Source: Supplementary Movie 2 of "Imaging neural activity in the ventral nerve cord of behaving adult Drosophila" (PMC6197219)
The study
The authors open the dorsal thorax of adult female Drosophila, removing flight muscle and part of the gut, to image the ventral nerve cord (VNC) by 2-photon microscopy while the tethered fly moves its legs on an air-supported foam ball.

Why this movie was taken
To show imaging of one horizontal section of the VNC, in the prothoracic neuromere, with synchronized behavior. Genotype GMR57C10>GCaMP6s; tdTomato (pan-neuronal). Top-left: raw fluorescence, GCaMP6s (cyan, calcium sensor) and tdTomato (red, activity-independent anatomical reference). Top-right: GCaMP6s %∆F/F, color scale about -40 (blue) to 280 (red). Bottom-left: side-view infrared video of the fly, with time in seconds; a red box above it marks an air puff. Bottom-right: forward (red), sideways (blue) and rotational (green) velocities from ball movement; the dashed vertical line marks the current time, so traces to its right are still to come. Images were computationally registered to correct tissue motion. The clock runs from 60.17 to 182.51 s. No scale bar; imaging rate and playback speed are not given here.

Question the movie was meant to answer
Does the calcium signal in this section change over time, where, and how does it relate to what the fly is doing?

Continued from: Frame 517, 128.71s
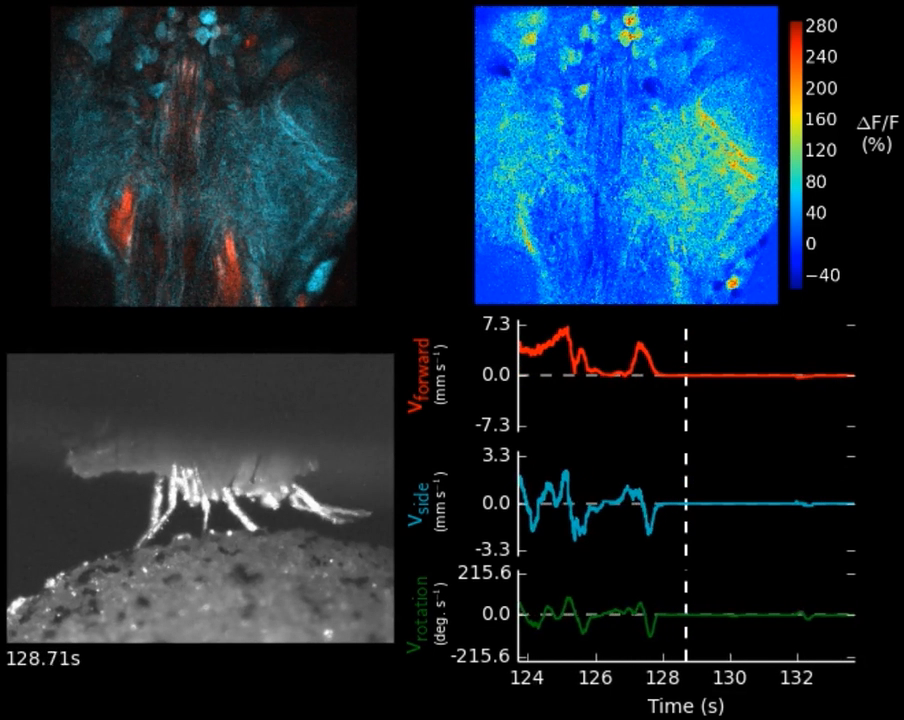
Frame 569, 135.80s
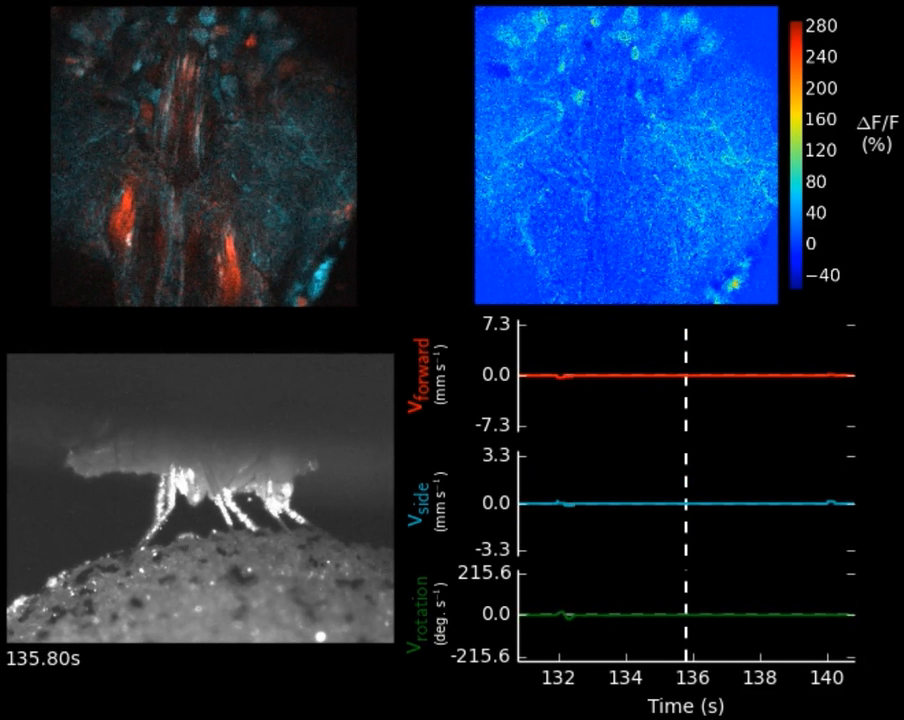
The front-leg circuit stays active for more than four seconds after walking stops because the fly is grooming, rubbing its front legs together in the air. From 128.71 to about 133.4 s the ball is nearly still, the extended front legs blur and change angle against each other, and the lateral neurites remain around 160-220% ΔF/F in their brightest parts. With the 2 s half-time seen after earlier bouts, residual calcium alone would have fallen to about a quarter, so this plateau needs continuing calcium entry. Motor drive and proprioceptive and touch feedback probably both contribute.

The strip and the opposite rear strand instead fade through 130.97 s. Near 131.4-131.9 s the front legs drop and are drawn in beneath the head before rubbing resumes; the opposite neuropil brightens in that image, around a tiny ball deflection, perhaps reflecting a change in leg use or balance.

Once the front legs are lowered by 133.67 s, activity falls on both sides with the familiar slow decay, leaving about a third at 135.80 s. Steady posture adds little calcium when the fly stands; here the raised legs are moving, not simply held. Somata outlines changed throughout the rubbing, making cell-body dimming unreliable.

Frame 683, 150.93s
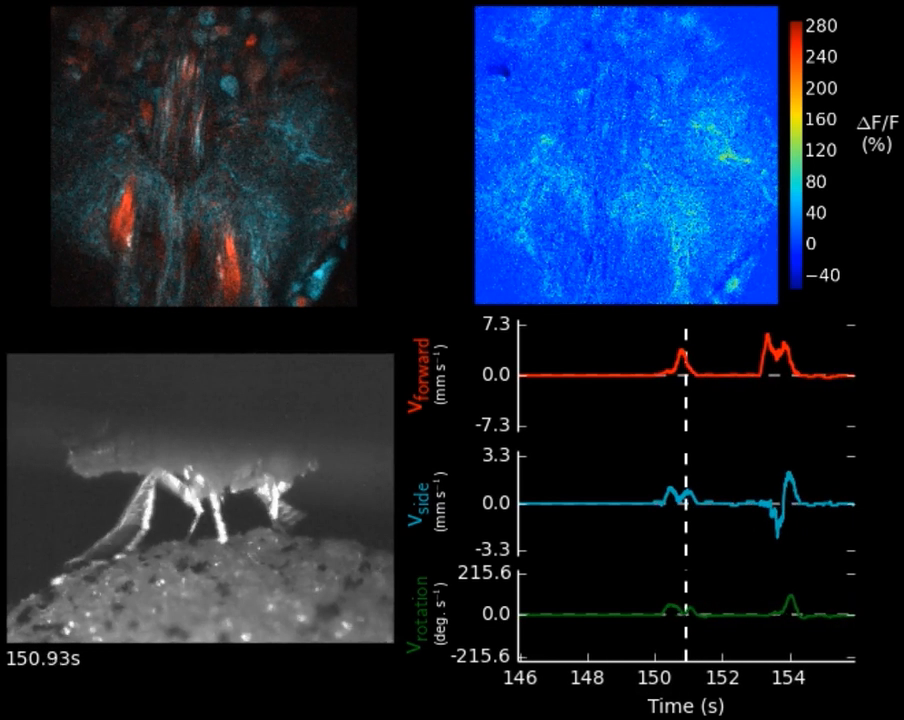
The front-leg circuit goes fully silent through a long stance, then is recruited on both sides by a short walk that begins without a marked puff. The legs hold nearly the same posture from 135.80 s to about 149.9 s while the remaining neuropil signal fades to baseline by 140.77 s. The mouthparts protrude several times, near 136, 140, 144 and 148 s, and a tiny ball deflection accompanies the one near 140 s, but none leaves a visible rise. Standing, even for many seconds, therefore adds little visible calcium above baseline.

The leading neuropil brightens first, in the image that appears at 149.66 s, while the legs are still planted and the opposite side is at zero; legs and ball start near 150.2 s. As in earlier bouts this could be activity preceding the step, but the roughly one-second image makes the order uncertain. By 150.93 s forward speed is just past a peak of about 4 mm/s, a hind leg trails far back and front-leg blur suggests stepping. The leading lateral neuropil reaches about 120-160% ΔF/F in its brightest neurites, the strip behind it about 80-140%, and the opposite side about 40-80%. Because the strip rises this early from a clean baseline, residual calcium from earlier movement cannot explain it. This supports a walking-related role, though sideways motion and turning accompany this walk. Midline tracts remain weak.

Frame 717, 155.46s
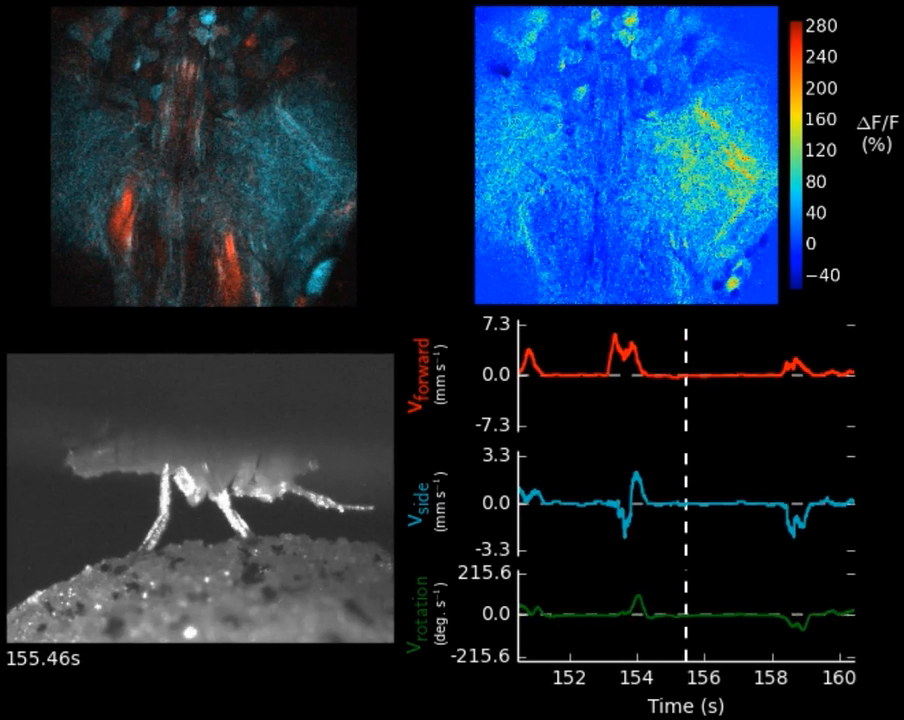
The front-leg circuit passes from stepping to front-leg rubbing, and its activity shifts with it. Calcium from the first short walk has fallen only by about a quarter at 152.53 s, when the legs are still. The second walk, again without a marked puff, starts just after 153.1 s and reaches about 6 mm/s; the calcium image on view at 153.33 s was acquired before it, so it says nothing about a delay. The next image, at 153.66 s, already shows a rise on both sides.

By then the strip behind the leading neuropil and a patch nearer the midline reach about 80-160%. The ball then stops, and from about 154.7 s the front legs extend and rub against each other in the air. The strip dims, but the lateral neuropil climbs to about 140-220% at 155.46 s, more than a second after walking, and the opposite side strengthens diffusely. A rise this late suggests continuing motor drive and proprioceptive and touch feedback from unloaded, grooming legs.

The somata and midline tracts also change appearance, however, so raising the legs probably shifts the cord. Some of this apparent switch, and the brightening of front somata, may be displacement.

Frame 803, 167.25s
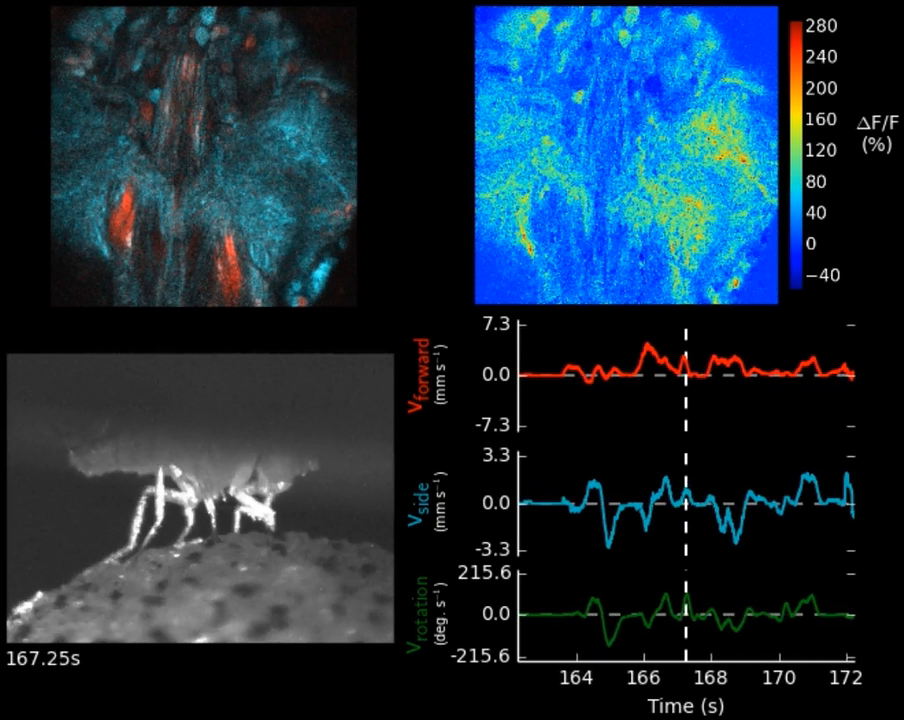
The front-leg circuit moves from front-leg rubbing to nearly continuous stepping and turning, and its activity redistributes again. The front legs keep rubbing in the air until about 158.1 s, and through 157.33 s the leading lateral neuropil holds about 160-220% ΔF/F in its brightest parts with the ball still, so calcium entry must be continuing. By 159.29 s the front legs are down and this signal is falling despite a small walk.

At 161.32 s the strip behind that neuropil and the opposite rear strand are moderately active although forward speed is below 1 mm/s. They therefore probably follow leg stepping or repositioning rather than speed itself. About a third of this fades by the next image, at 162.52 s, during a short stance.

Just after a sharp turn, at 165.32 s, a focal patch in the leading neuropil leads at roughly 160-200%. After forward walking of about 4-5 mm/s, the strip and opposite rear strand reach similar levels by 167.25 s, perhaps as intersegmental neurons join. No puff is marked. The cord's outline and somata have shifted, however, so displacement may inflate the widespread rise, especially among front somata.

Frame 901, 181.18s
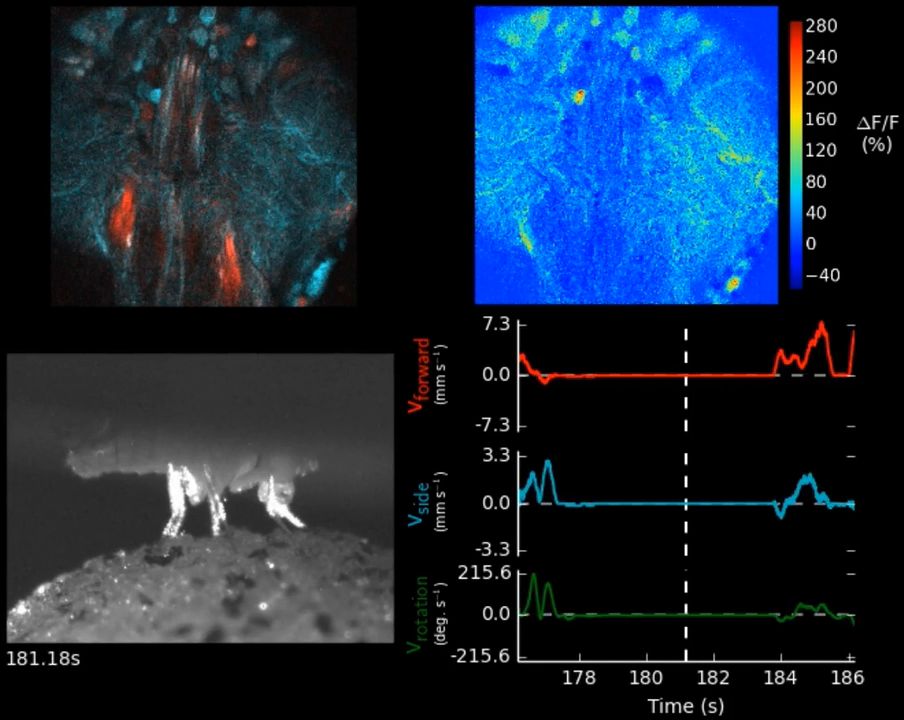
The front-leg circuit stays recruited through about ten seconds of stop-start stepping and turning, then passes through a bout of front-leg rubbing into rest. Pauses in ball motion are too short for GCaMP6s to clear, so the leading neuropil stays high overall from 169.65 to 177.02 s, with its brightest parts mostly near 160-220% ΔF/F. The strip behind it dips by about a fifth by 173 s, then passes 200% in places in the image on view at 177.02 s. That image, first shown at 176.38 s, follows a series of sharp turns mixed with forward steps of about 4 mm/s, so turning and forward stepping cannot be separated here.

From about 178 to 179.9 s the ball is still and the front legs extend forward and rub in the air. The strip falls to about half its peak, while the leading neuropil remains high out to its lateral edge, repeating the earlier grooming bouts and suggesting continuing motor drive and leg feedback. The legs are lowered by 180.11 s, and at 181.18 s the leading side retains about a third of its level, with lateral neurites and the opposite rear strand lingering most. Somata change outline between postures, so displacement still confounds their peaks. No puff is marked.

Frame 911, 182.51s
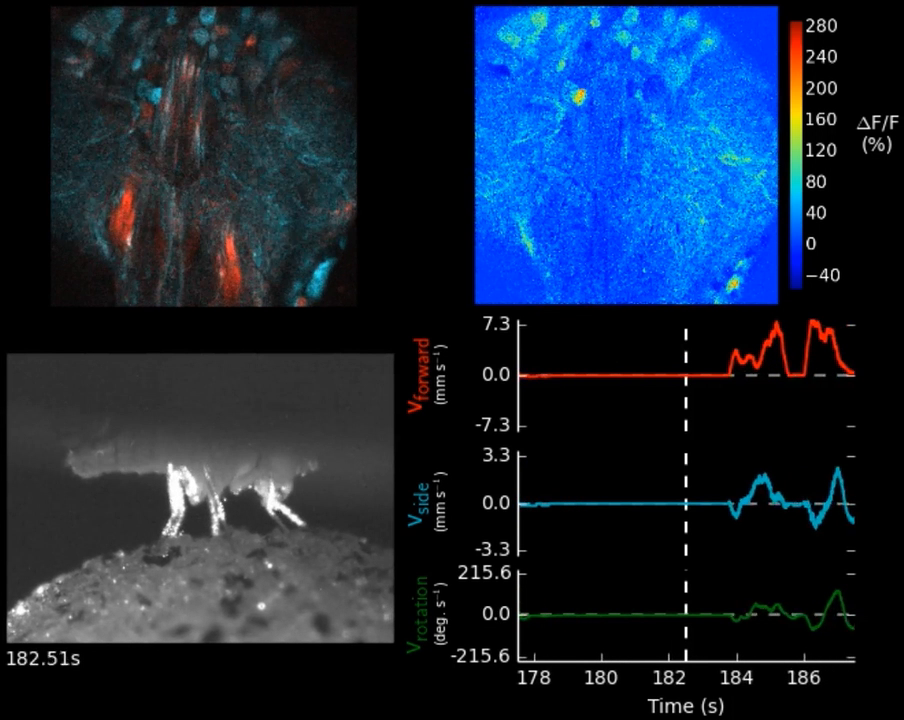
The front-leg circuit is on its way back to rest: calcium keeps clearing while the fly stands and the ball stays still. From 181.18 to 182.51 s the leading side's lateral neurites fall from about 120-160% to 80-120% ΔF/F, and the opposite rear strand and diffuse neuropil dim with them. The mouthparts are protruded until about 181.7 s and withdraw by 182.15 s while the legs stay planted, without interrupting the decline, as expected if this segment serves the front legs. Forward walking is due at about 183.8 s, yet no neuropil rise precedes it by 1.3 s.

A cell body beside the midline tracts remains near 200% while the neuropil fades. Displacement may contribute, though slower somatic calcium clearance is possible.

Across the movie, then, lateral neuropil activity follows stepping, turning and front-leg rubbing rather than standing. The single puff marked, at 84.23 s, came while the fly was already active and just before a turn, so a direct puff response remains unresolved.

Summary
The prothoracic neuromere combines descending commands with front-leg feedback to control stepping, grooming and posture. Pan-neuronal GCaMP6s pools calcium from many neuron types and lags their firing, and the calcium image refreshes only about once per second. The circuit starts quiet in a standing fly (60.17 s). It is then recruited in bouts, beginning near 63.2 s and again near 74 s, when lateral neuropil and thin neurites brighten, usually more on one side (75.16 s). During faster walking, around 90 and 123-125 s, activity spreads to the opposite neuropil and a lengthwise strip behind the leading side. When the fly rubs its front legs together in the air with the ball nearly still (106.4-108, 128.7-133.4, 154.7-158.1 and 178-179.9 s), the strip fades but lateral neuropil stays active. After the legs settle, calcium clears with a half-time near 2 s, leaving little signal during long stances (112.78-121 and 140.8-149 s). Stop-start stepping keeps the circuit recruited from about 165 to 177 s, and after a last rubbing bout the signal is still decaying at 182.51 s.

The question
Partly answered. Calcium clearly changes over time, mostly in lateral neuropil, its neurites, the strip and the opposite rear strand; midline tracts change much less. It rises with stepping, turning and front-leg rubbing, and falls during standing, even when the mouthparts move: compare 60.17 and 112.78 s with 75.16 and 150.93 s. Ball speed alone is a poor predictor, because the lateral neuropil holds its level at 128.71-132.87 s with almost no ball motion. One air puff is marked, at 84.23 s, about a second before a sharp turn; the modest rise that follows resembles those of unprompted turns, so a direct sensory response cannot be separated from leg use. The movie cannot separate motor drive from feedback, identify neurons or order events within a second. Tissue displacement, greatest during rubbing, makes cell-body responses unreliable.

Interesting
First, lateral neuropil stays active while grooming front legs barely move the ball, as the strip dims. Separate populations may serve front-leg rubbing and stepping. I am moderately confident because this recurs, though displacement contributes. Sparse drivers for motor, sensory and intersegmental neurons, imaged with leg tracking, would test it. In other work, some ascending neurons with neurites in this segment encode foreleg-dependent behaviours such as eye grooming, whereas those spanning all three leg segments encode walking or resting [PMC10076225].

Second, a cell body beside the midline tracts is near 200% at 182.51 s while the neuropil fades, and is weakly elevated at 112.78 s; both follow rubbing bouts. It could show slow somatic clearance or persistent firing. Confidence is low because soma outlines shift; volumetric imaging with tdTomato ratios or electrophysiology could decide.

Third, one lateral neuropil usually leads, even when turn direction differs (75 and 85 s), and in five bouts (63.17, 74.06, 82.09, 89.02 and 149.66 s) its rise is shown before the legs visibly move. Unequal leg use or a tilted section could explain the bias; activity preceding movement, or images displayed from the start of a one-second acquisition, could explain the timing. Confidence in the bias is high, in its cause and in true pre-movement activity low. Faster imaging at matched depths on both sides, with each leg tracked, would distinguish them.

